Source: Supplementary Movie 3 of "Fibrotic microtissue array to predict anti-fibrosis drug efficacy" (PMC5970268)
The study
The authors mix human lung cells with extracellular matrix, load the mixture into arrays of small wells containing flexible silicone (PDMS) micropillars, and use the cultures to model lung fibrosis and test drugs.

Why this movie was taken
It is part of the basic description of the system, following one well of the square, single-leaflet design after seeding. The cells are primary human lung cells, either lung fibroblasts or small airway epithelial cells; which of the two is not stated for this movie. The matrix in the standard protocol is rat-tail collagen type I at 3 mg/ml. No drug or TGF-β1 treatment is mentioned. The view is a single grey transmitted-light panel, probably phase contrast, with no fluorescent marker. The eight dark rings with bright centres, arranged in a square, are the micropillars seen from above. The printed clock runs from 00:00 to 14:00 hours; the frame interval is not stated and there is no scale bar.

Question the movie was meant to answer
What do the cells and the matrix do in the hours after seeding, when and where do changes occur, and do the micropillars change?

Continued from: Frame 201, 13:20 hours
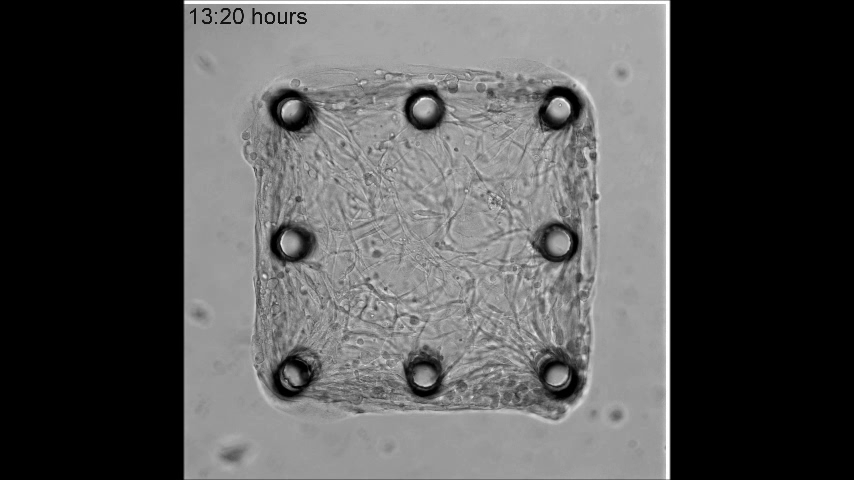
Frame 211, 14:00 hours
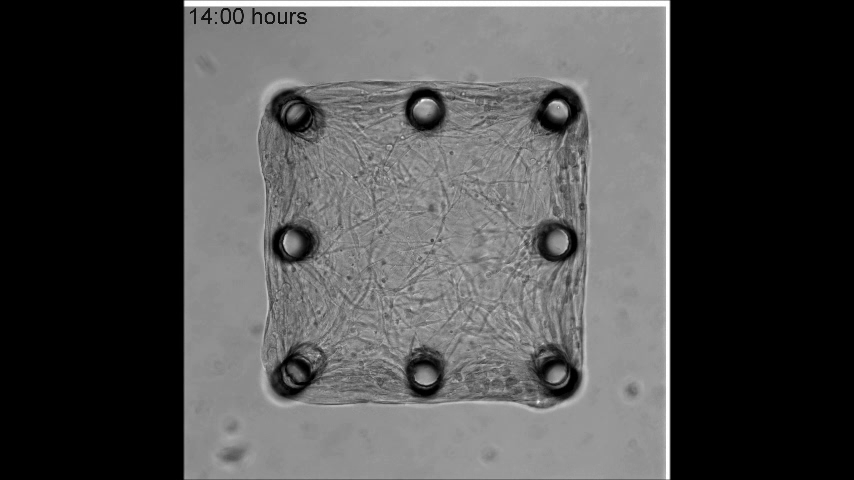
The cells have now pulled the tissue in on all sides, and the corner pillars yield much further than before. Every border retreats by about a fifth to a third of a pillar width. The lagging bulge beside the opposite row withdraws slightly more and flattens, and the round cells outside that row are drawn into, or hidden within, a smooth rim of parallel strands. Collective actomyosin traction has probably overcome the outer layer's remaining slack, concentrating load along the borders between anchors.

The lit centres of two corner pillars, one beside the former bulge and one at the dense row, shift diagonally inward by roughly a seventh of a pillar width in this interval, and the other two by about a twentieth. From their early positions, all four corners have moved inward, by about a tenth of a pillar width at the least affected and a quarter at the most. Their rings look offset or doubled, most newly at the corner beside the former bulge, as expected if the tips tilt over fixed bases. Mid-side pillars move less, fitting corners pulled along two edges. Because the lit centre is only the overlap of top and base, the tips have probably moved further than this, but no force can be read without the pillar stiffness.

This is a single step larger than its predecessors, and interior cells cannot be matched across it, so its pace is unresolved.

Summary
The cells act as many small actomyosin motors in a soft matrix, and the eight pillars resist their combined pull. At 00:00 the cells are round and spread from wall to wall. By 00:40 the gel has left the walls while its pillar-held interior stays put. A corner attachment releases by 02:40, and the slow edge beside the densely seeded row starts to retreat by 03:20, moving a further third to half of a pillar width between 04:40 and 06:40. Meanwhile interior cells extend and branch, and by 06:40 many are elongated, with strands between pillars. By 08:40 dense fans converge on the dense-row corner pillars, and a thin outer layer carries rounded cells inward. Corner pillars lean measurably by 10:00. At 14:00 the tissue is a smooth-edged square sheet covering a little under half the well's starting area, and all four corner pillars have shifted inward, by a tenth to a quarter of a pillar width. Cell traction through integrins, with alignment and tension reinforcing each other, probably drives this, but neither molecules nor force were measured.

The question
The movie answers most of the question. It clearly shows the matrix withdrawing from the walls first (00:00 to 00:40), then shrinking unevenly from its free rim through 14:00, while cells spread and elongate (mainly 02:00 to 06:40) and align around pillars (06:40 to 10:00). The pillars do bend, gradually and corners first: the inward shift of the corners averages about 4 per cent of a pillar width at 10:00, a tenth at 13:20 and a fifth at 14:00, while mid-side pillars move far less. Focus changes blur the onset, which could lie around 08:00. Force, cell type, collagen alignment and the share of passive shrinkage remain unknown without pillar stiffness, labels or a cell-free control.

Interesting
Alignment precedes measurable bending by a few hours: strands are clear at 06:40, corner lean at 10:00. Organisation may be needed to concentrate force, or stiff pillars may hide early load. The order is fairly certain, its cause is not. Softer pillars, collagen reflection imaging and timed myosin inhibition would test this.

The crowded edge beside the dense row retracts late. Wall adhesion or gel thickness may outweigh local cell number there. I am moderately sure of the delay but unsure of the cause; non-adhesive walls and controlled seeding gradients, with depth imaging, would separate these.

Rounded cells outside the main rim creep inward in order for hours, faster after 07:20, and are no longer distinct at 14:00, when the border is smooth. A thin matrix layer probably tethers them, and they may then spread or be buried. Tethering is likely, their fate uncertain. Labelled cells and collagen, followed in three dimensions at short intervals with a death marker, would show it.

